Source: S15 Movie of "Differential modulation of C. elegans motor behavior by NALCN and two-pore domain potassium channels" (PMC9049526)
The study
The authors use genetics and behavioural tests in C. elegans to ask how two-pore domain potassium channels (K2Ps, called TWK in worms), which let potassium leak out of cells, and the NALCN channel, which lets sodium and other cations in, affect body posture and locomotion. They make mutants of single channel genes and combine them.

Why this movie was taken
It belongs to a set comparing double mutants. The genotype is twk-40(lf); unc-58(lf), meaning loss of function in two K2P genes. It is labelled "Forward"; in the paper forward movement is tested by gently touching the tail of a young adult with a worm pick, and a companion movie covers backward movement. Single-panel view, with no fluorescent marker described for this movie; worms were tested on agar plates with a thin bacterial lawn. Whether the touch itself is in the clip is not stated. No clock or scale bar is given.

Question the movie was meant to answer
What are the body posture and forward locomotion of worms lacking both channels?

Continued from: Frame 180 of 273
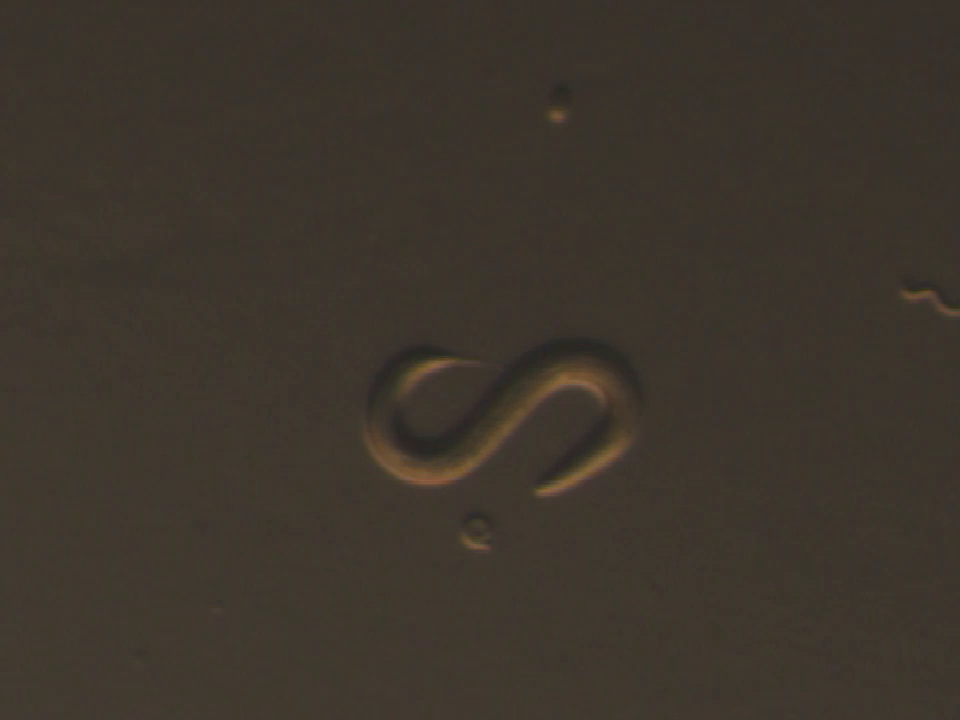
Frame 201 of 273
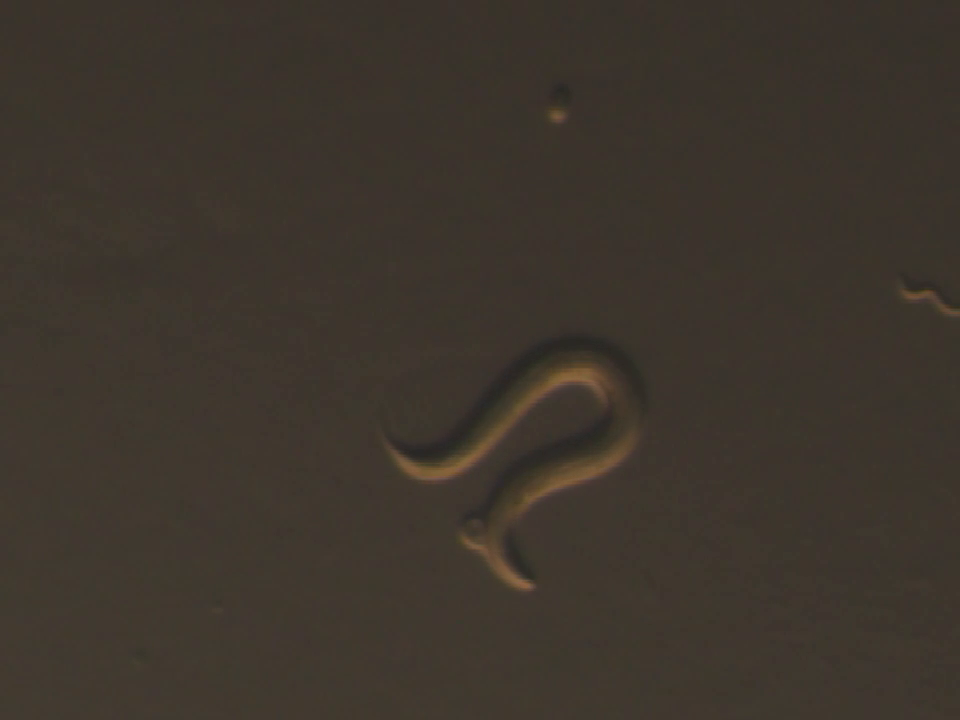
The double mutant switches its head bend to the other side before its loop closes, then keeps crawling forward by about a fifth of its length. Early in the interval, the head curves away from the midbody flank while still in open agar. Unlike the switches near frames 51, 92 and 143, this one cannot have been started by self-contact, so the head circuit has probably shifted contraction to the opposite muscles on its own. My suggestion that contact redirects the head is therefore weaker, though contact may still assist.

The head next meets the coiled larva, slows briefly and turns sharply past it. The obstacle may sharpen this bend, but the head had already begun turning that way, and no backing follows the encounter. The large bend stays nearly fixed on the agar as the body slides through it, while the older bend shrinks toward the emerging tail, so head-to-tail relay persists. Bends remain deep, but self-collision is not obligatory in every cycle.

The larva is still coiled, so its apparent opening did not progress.

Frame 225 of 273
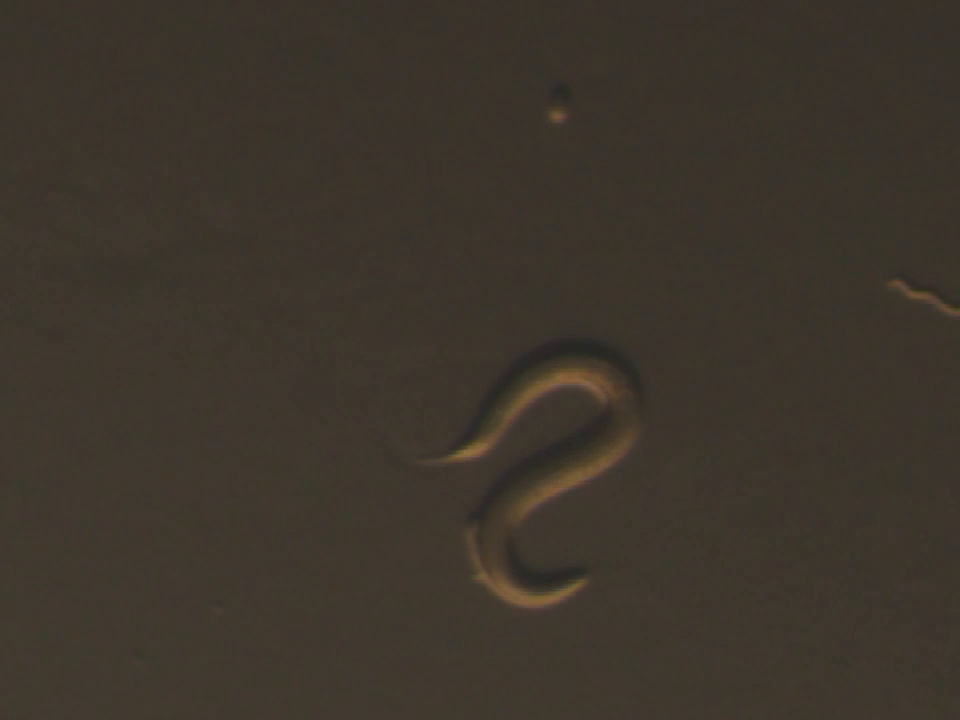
The double mutant nearly stalls beside the larva, then resumes forward crawling and deepens its new bend on the same side, advancing by roughly a tenth of its length overall. During the stall, the sharp neck kink opens and the head swings outward, while the tail barely moves. The head then flexes back through open agar, growing the kink into a broad hook as the tail slides in and its hook flattens. Head and neck muscles must therefore be contracting strongly beyond the larva, so the obstacle is not needed to explain the bend's depth. Its contact may have caused the stall, but a dip in forward drive would look the same.

The older loop stays nearly fixed on the agar as body feeds through it, so bend order survives this interruption and no reversal follows.

The larva now uncoils along the adult's outer flank. The adult's pushing may have helped, but its earlier coil was clearly not permanent.

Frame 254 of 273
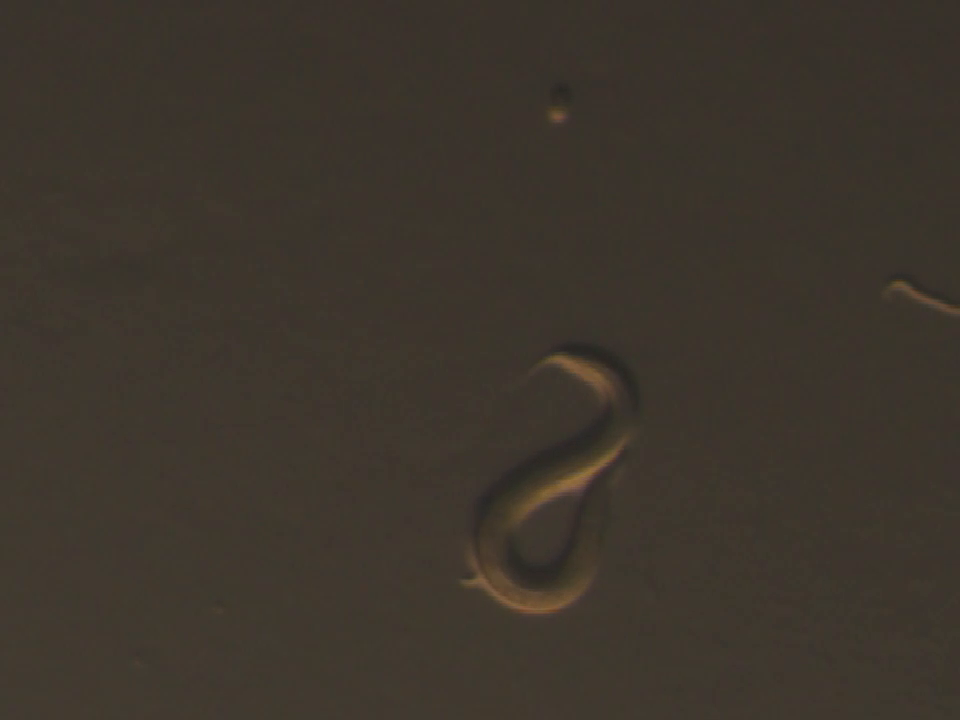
The double mutant closes its loop again while crawling forward at a fairly steady pace, by about a fifth of its length. The head hook sweeps inward through open agar until its tip meets the midbody flank, so head and neck muscles must be driving the fold. Only after contact does the head turn outward and slide along the flank toward the tail. Contact redirects it here, or coincides with a switch the head circuit was already making. Self-collision, skipped in the last half-cycle, is therefore frequent but not obligatory.

The large bend stays almost fixed on the agar as the body feeds through it, and the older bend shrinks into the tail, which is drawn in along it. By the order of bends, this is the same-side closure seen near frames 51 and 143, again about a hundred frames later. The rhythm generator and tailward relay thus seem fairly regular, despite the meeting with the larva, while bend depth remains extreme. Without a control worm here, though, the period cannot be called normal.

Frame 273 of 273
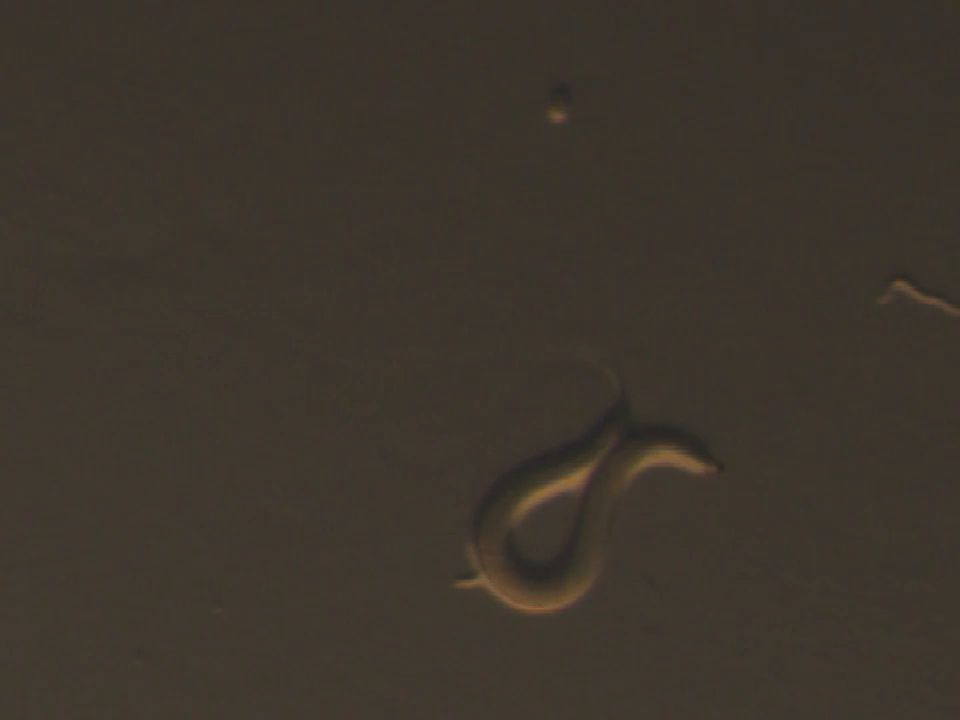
The double mutant escapes its loop for a third time on this side, again by forward crawling, advancing by roughly a sixth of its length. The head slips along its flank, emerges beside the tail and curves away from it. This new bend opposes the large loop and deepens in open agar, so head and neck muscles have probably switched their stronger side actively. The loop stays almost fixed while the tail is drawn in along its old path, so the tailward relay continues. The halt at the very end is repeated frames rather than a stop by the worm.

Across the clip, the animal keeps forward propulsion, alternating bends and their head-to-tail order without a clear reversal, but its very deep bends repeatedly fold it onto itself. That fits overexcitable motor neurons or muscle, though the movie cannot identify the cells or separate the contributions of TWK-40 and UNC-58 without control and single-mutant worms.

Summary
The adult double mutant crawls forward throughout by making dorsoventral bends at the head and passing them tailward, with body-wall muscles on opposite sides shortening in turn. In other work, head motor circuits start such bends and B-type motor neurons couple each bend to the one ahead (PMC8560089); that arrangement is inferred here. The worm starts tightly looped (frame 1) and slides out head first by frame 16. Opposing deep bends follow in order (frames 29 to 67). Loops are closed on one side at frames 51, 143 and 254, and a mirror-image loop closes between frames 81 and 92. Each time the worm escapes by sliding along its own flank (frames 67, 102, 163 and 273), never by a clear reversal, and the tail keeps sliding through the self-contacts. At frame 201 the head switches sides before closing a loop, so self-contact is not required for switching. The only clear stall comes beside a coiled larva (frames 201 to 225), after which crawling resumes. Deep bends probably reflect high excitability of motor neurons or muscle, but no cell's activity is seen.

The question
In this animal, posture is a strongly exaggerated S or loop, with deep bends on both sides, and forward locomotion persists. Frames 67, 117 and 180 show the deep alternating bends; frames 51, 143 and 254 show the recurring loop. Traced by hand, the body slides nearly three lengths along its track, yet its centre ends only about half a length from its start (frames 1 and 273), so propulsion persists but travel is inefficient. In the paper's companion forward movies, a wild-type worm makes shallow waves (a single bend of about 100 degrees in one traced frame), an unc-58(lf) worm bends moderately deeply, and a twk-40(lf) worm already bends by about 240 degrees, as the double mutant does, but without closing loops. The double mutant therefore resembles twk-40(lf), perhaps more tightly folded; losing UNC-58 as well does not restore a normal posture. This rests on one animal per genotype, with no size scale, clock or visible tail touch, so it cannot establish how the two channels interact.

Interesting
1. The head and neck repeatedly press against the flank without triggering a clear reversal (frames 92, 163 and 254). Sliding contact may be too gentle, or strong forward drive may override the backing circuit. I am confident of the behaviour, unsure of the cause. Calibrated anterior touch and AVA calcium imaging, compared with controls, would test this.

2. Same-side loop closures recur after roughly 90 to 110 frames, the longer interval including the stall beside the larva. By eye, cycles take about 50 frames in the wild-type movie, about 45 in unc-58(lf) and about 75 in twk-40(lf), and all these files repeat frames in the same pattern, so the double mutant's rhythm is probably slow, not only its bends deep. Confidence is moderate: there are two intervals, and true frame rates are not given. Curvature tracking across single and double mutants, with cell-specific rescue of each channel, would test it.

3. The larva near the adult is tightly coiled for much of the clip, then uncoils along the adult's flank (frame 225), while other larvae show shallower waves. Several larvae also curl in the same genotype's backward movie, where the adult winds into a spiral after being touched, so coiling may be part of the genotype, though rest, stage or handling could also explain it and the larvae were not genotyped. The adult's push may have roused this one. Confidence is low. Genotyped, stage-matched larvae could be filmed alone and after gentle touch.

